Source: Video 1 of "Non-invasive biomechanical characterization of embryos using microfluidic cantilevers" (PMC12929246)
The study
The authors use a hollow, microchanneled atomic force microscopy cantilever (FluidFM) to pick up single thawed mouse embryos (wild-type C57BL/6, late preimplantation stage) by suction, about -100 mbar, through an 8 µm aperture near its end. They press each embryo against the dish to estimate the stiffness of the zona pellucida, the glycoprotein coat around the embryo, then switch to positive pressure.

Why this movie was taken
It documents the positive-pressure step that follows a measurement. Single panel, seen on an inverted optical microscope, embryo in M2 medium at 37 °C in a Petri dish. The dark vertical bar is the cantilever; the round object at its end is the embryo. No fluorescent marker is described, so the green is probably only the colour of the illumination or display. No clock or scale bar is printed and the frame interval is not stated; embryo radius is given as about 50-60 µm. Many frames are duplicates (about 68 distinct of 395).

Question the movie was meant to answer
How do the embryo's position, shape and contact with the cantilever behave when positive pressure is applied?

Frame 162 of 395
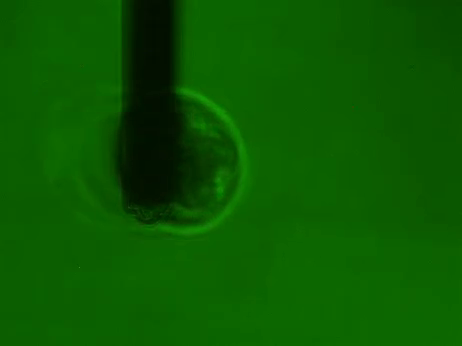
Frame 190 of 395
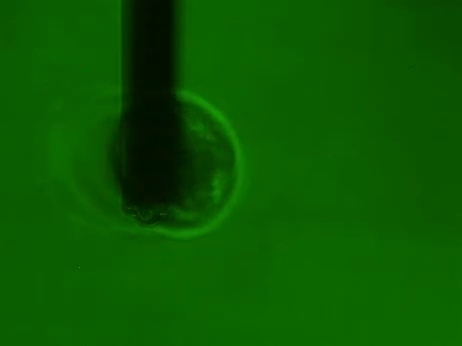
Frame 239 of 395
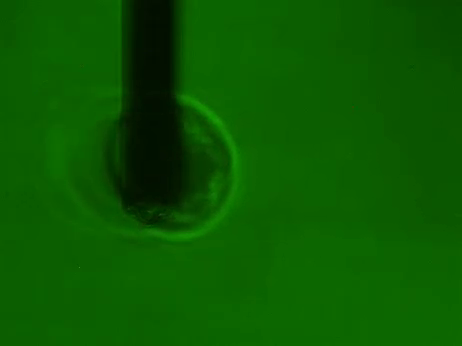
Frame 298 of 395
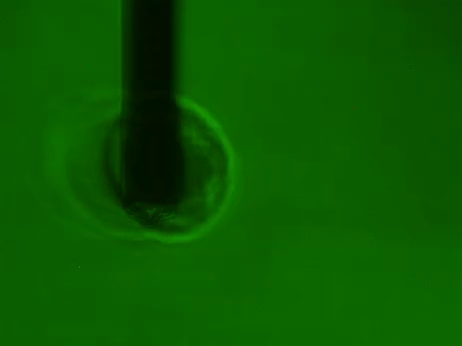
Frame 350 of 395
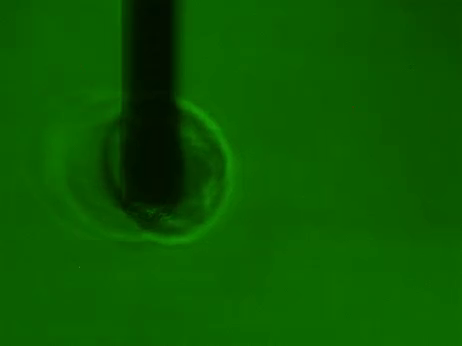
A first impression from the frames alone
Two overlapping contours: a circle of about the original embryo size plus a larger faint lobe, so the far arc may not be the original zona edge. Seen: late in the movie the dark far-side margin runs obliquely past the tip and appears to meet the bright exposed rim. Together they suggest a closed, nearly circular body, by eye about as wide as the zona at the start. The faint arc leaves this circle at the kink and encloses an extra crescent on one side. The notes read the dark margin as the cell mass and the arc as probable zona. Inference: the dark margin could instead be the coat's far edge, darkened by one-sided contrast when defocused. The arc would then be an extra boundary, such as a fluid bleb, a shed or lifted outer layer, or an optical ghost. If the notes are right, fluid has lifted the zona off the cells on one side only. The two readings have opposite meanings for coat integrity and for delivery of fluid into the perivitelline space. The background does not predict the lobe.

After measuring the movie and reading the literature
Faint lobe beside embryo is probably defocus ghost
In the one embryo filmed, the faint lobe seen late in the movie is a set of nested arcs that spread while the embryo goes out of focus and then hold still, so it is more likely an optical ghost of the embryo's edge than fluid lifting its coat, although no focal series exists to prove it.

First, the limit: the deciding test, a focal series or a coat stain, does not exist here, and there is one embryo in one movie. The contours can be measured; their cause cannot be tested directly.

After the pressure step the embryo slides up and right relative to the cantilever, and a faint curved outline grows on its left. The first reader suggested that this outline may not be the original coat but a second boundary or an optical ghost, with the true coat lying along the dark margin beside the cantilever.

The contours exist. In 7 of 7 late frames the dark margin and the dark line inside the bright right rim share a circle of about 59 px radius, close to the 60 px of the bright zona line in frame 1. The agreement is weaker than it looks: the right side alone misses the left margin by 13 px at frame 239 and by 3 px only at the end. The zona's left edge passes behind the cantilever beforehand, so the margin cannot be assigned to coat or cells.

The lobe is not one larger outline. In one sector two arcs are found in 39 of 39 sampled late frames, though rarely or never nearer the kink, where they merge. The main arc is only slightly larger than the rim and is shifted left, like a displaced copy.

The arcs spread during the fast loss of cell detail (rank correlation -0.92 to frame 200) and then hold still relative to the embryo. The cantilever edge stays nearly as sharp, which suggests that the embryo itself left focus. But the match is not exact: measured in the embryo's own frame, detail continues to fade slowly after the arcs stop, and the later correlation has the wrong sign. The apparent rim radius also grows alongside the arc, so genuine swelling would give similar timing. Tip texture softens too.

A rough wave simulation with assumed off-axis light gives one-sided edges displaced by the right order. It does not reproduce the two arcs at one defocus or the dark margin, so it shows plausibility only.

I read the lobe as a defocus ghost, probability about 0.75. The reader's caution about the far arc is supported; a lifted coat or bleb is neither supported nor excluded. The paper calls the clip the release and does not discuss the lobe; its matching figure, S2d, precedes it. Defocus-made false edges are known in bright field. Practically, late frames of this clip should not be used to measure coat width.

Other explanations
1. Fluid lifting the zona off the cells on one side (dark margin = cell mass, arc = zona), 0.12. For: it follows the pressure step, the rim radius grows with the arc (+0.86) and the arc then holds, as a coat inflated to a limit would. Against: two arcs in one sector in 39 of 39 late frames; concave kink. Not excluded.
2. Fluid bleb or lifted outer layer outside an intact zona, 0.07. For: dark ring about as wide as the original zona (58-60 against 60 px). Against: that ring is not anchored by the right side alone until late; more than one layer would be needed. Not excluded.
3. Rolled or tilted embryo with its far side at another depth, 0.04 as sole cause. For: fitted centre moves about 29 px right and 47 px up from frame 1 to 145. Against: does not by itself add nested arcs. May contribute to the ghost.
4. Video compression, 0.02 as sole cause. For: blocky background, step changes near frames 207 and 240 in the body-frame plot, static blotch at x about 55. Against: curved arcs move with the embryo.

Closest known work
Nearest: PMC3928359 (passages opened). Bright-field images of transparent objects out of focus show fringes and sign-changing contrast that make boundaries hard to locate. Same: misleading edges from defocus. Differs: small beads, microtubules and bacteria; no embryo, no cantilever. Left as new: at most one instance of such an edge beside a FluidFM-held embryo, which is not a biological finding.
PMC3922779 (passages opened): defocused bright-field cells have partial halos and broken boundaries.
PMC8967278 (passages opened): medium injected through a laser-made opening enlarges the perivitelline space; nearest to the real-fluid rival. There the zona is opened; here the paper states suction does not penetrate it.
PMC11831467 (not opened, listing only): oblique bright-field feature displacement used to track focus.
PMC12929246: source paper (opened); does not discuss the lobe.

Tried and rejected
Free circle fits to arc and margin mixed different arcs and hit bounds; replaced by ridge tracing. First dark-ring fit mis-traced cell edges, rms 4-9 px; repeated with a constrained search. Fixed-window blur was confounded by drift; repeated in the body frame, which removed the claim that blur and arc stop together. The original left zona band passes behind the cantilever around frames 90-104, so the late dark margin could not be identified by tracking. Fig. 3c dropped as evidence against a lifted coat because it is probably another embryo. Symmetric light in the simulation gave two-sided halos. Searches for a lifted zona or FluidFM embryo injection found no match.

